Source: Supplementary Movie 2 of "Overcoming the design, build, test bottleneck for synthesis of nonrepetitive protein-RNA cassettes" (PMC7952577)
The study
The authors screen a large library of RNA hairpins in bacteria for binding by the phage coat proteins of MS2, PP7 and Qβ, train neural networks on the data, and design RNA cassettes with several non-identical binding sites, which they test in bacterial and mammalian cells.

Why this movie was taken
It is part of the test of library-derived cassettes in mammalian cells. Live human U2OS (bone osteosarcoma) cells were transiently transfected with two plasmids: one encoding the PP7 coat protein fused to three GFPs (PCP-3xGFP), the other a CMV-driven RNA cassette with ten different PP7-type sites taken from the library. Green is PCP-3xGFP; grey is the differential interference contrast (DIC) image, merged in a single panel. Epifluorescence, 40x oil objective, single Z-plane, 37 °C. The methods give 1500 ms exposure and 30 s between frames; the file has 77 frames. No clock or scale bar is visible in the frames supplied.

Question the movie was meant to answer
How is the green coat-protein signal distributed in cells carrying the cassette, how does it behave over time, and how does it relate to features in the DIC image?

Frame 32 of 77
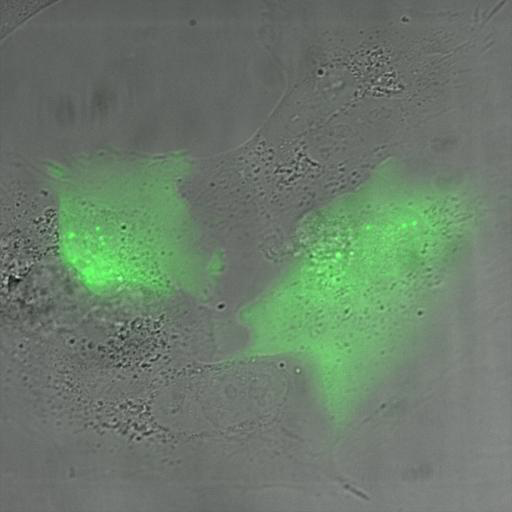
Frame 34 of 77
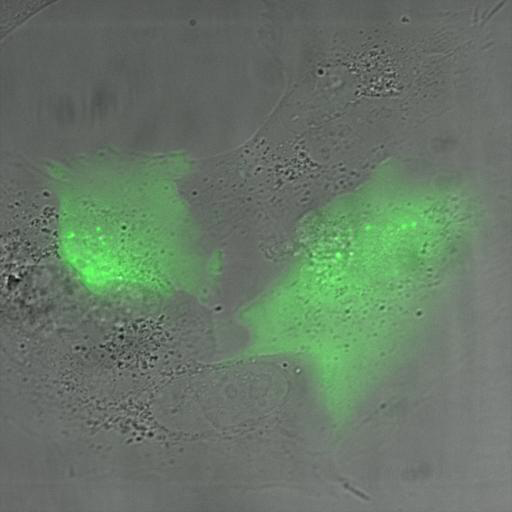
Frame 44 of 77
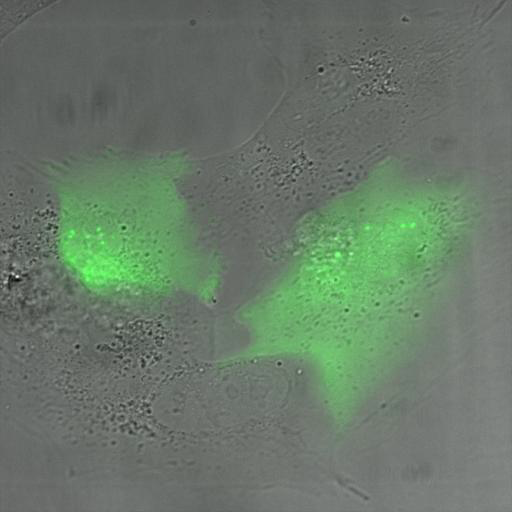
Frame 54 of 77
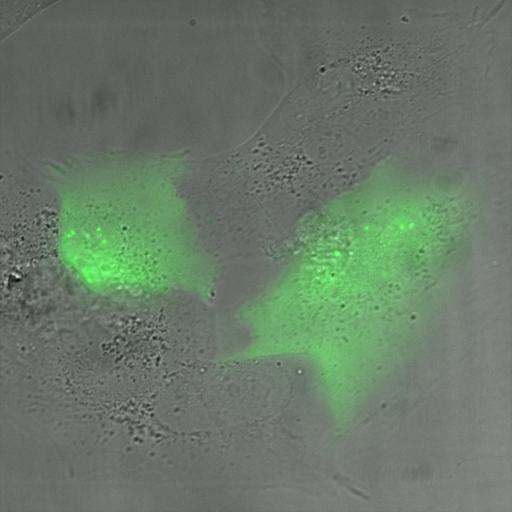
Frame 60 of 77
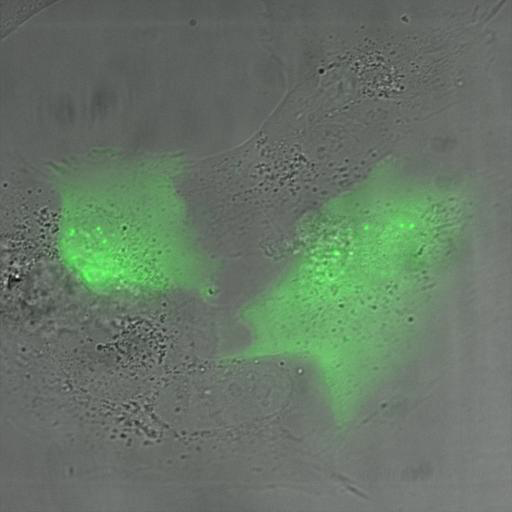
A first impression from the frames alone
The close pair switches from nearly fixed spacing to repeated approach and separation. Seen: the pair's spacing is almost constant up to about frame 35. It looks clearly shorter in frame 37, then lengthens and shortens several times through frames 40-44 and 60-77 without the spots fusing. The line joining them also becomes flatter relative to the row. Inference: a change in mobility, rather than steady jitter, suggests a tether loosened, the pair rotated out of the focal plane, or the underlying compartment deformed. Established: liquid-like condensates brought this close often coalesce, so lasting separation favours solid-like or separately tethered bodies.

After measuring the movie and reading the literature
Two glowing RNA spots draw closer, stay separate
In one pair of glowing RNA-protein spots in one living bone-cancer cell, the gap shrank by about a fifth and wavered more in the second half of the film, mainly because one spot moved more, and the two stayed separate; the cause was not tested.

The cause of this motion cannot be settled here: there is no marker for an anchor, no z-stack and no second clean pair. What follows concerns one pair of coat-protein puncta in one U2OS cell.

The pair, B and C, lies at the end of a short row beginning with an isolated punctum, A. The first reader saw a nearly fixed spacing until about frame 35, then repeated approach and separation. The change is real but the switch is not sharp. Spacing averages 10.1-10.2 px to frame 35, 8.8 px in frames 36-59 and 8.1 px in 60-77, roughly 3.2 falling to 2.5 um on a scale inferred from Fig 5e. Its scatter rises from 0.31 px in frames 2-35 to 0.53 px afterwards (block permutation p=0.0004), and survives both removal of the late frames and a third spot in the fit. Synthetic static pairs gave about 0.2 px at four of six sites; the other two were noisy.

Against a switch: frames 2-15 are already more variable than 16-35 (p=0.038) and cannot be told from frames 36-63 (p=0.33). A decline starting between frames 12 and 29 fits slightly better than a step at 36. The flattening reverses at frame 64. So the steady stretch is a quiet spell, followed by gradual approach with renewed wavering.

Most of the added motion is B's; C gains less and A none. The cell edge retracts from x=455 to 440 and the A-C row shortens by about 5%, too little to explain the pair's 20%. The best reading is ordinary constrained motion of one RNA-protein body over slow cell deformation. Focus is the main rival: A and C widen together around frames 34-40, just as the approach begins, although B does not. In frames 64-77 B is broad and may include a second object.

Two inferences are untested. Nothing here identifies a tether. Lasting separation does not show a solid body, because fitted centres stay about 2 um apart and contact was never demonstrated.

The paper shows this cell in Fig 5e and calls the puncta rapidly mobile. When a reviewer asked about puncta dynamics, the authors pointed to another manuscript, which I did not open. Gel-like coat-protein granules and P-bodies held by and released from the ER in U-2 OS cells make the behaviour unsurprising. None of five other movies gave a clean repeat. Only the spacing record of this pair is new, so interest is low.

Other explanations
1. Focus change or axial tilt, about 25%. For: A and C widths covary (r=0.55), and in frames 34-40 they are 2.04 and 2.16 px against 1.81 and 1.91 in 16-35, around the onset. This corrects my first report, which said there was no shared defocus. Against: B stays 1.81 px; the widening ends while spacing stays short. A single plane cannot exclude tilt.
2. Localisation or compression error or DIC texture, about 10%. For: 2 of 6 injection sites were noisy; luma mixes DIC and GFP. Against: 4 of 6 sites at about 0.2 px, three estimators, quiet neighbours.
3. B composite, or another body beside it. Contributor to frames 64-77: B width 1.8 to 2.27 px and a downward jump. As the whole cause about 5%: the effect persists in 36-63, when B is narrow, and in a three-spot fit.
4. Discrete tether release, about 5%. For: quiet 16-35, then variable. Against: 2-15 also variable, gradual onset, no marker.

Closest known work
Nearest opened: PMC9649756 (passages read), same laboratory: gel-like coat-protein/RNA granules, citing solid RNA granules with virtually no fusion events. Same: coat-protein/RNA puncta for which lack of merging is expected. Differs: in vitro and bacterial by its abstract and methods passages; no paired-spacing result in mammalian cells in the passages read.
PMC10088059 (passages read): in U-2 OS cells P-bodies are tethered to, recruited to and released from ER tubules. Same: cell line, changing constraint on RNA granules. Differs: endogenous granules, ER marker.
PMC7952577 (opened): source; mobility in words only.
PMC6890474 (abstract in search only): RNA granules hitchhike on lysosomes.
Left as new: only the spacing record of this one pair.

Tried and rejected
Chroma tracking (16-px blocks). Stage drift as cause: at most about 0.8 px at sampled frames and common to both spots. Frame 1 excluded for display scaling. Saturation as cause: local peak green 229-253 in sampled frames. Levene tests of a check replaced by block permutation, because residuals are autocorrelated. The first report's statement that there was no common defocus is withdrawn. Automated tracks in Movies 4 and 5 not used.

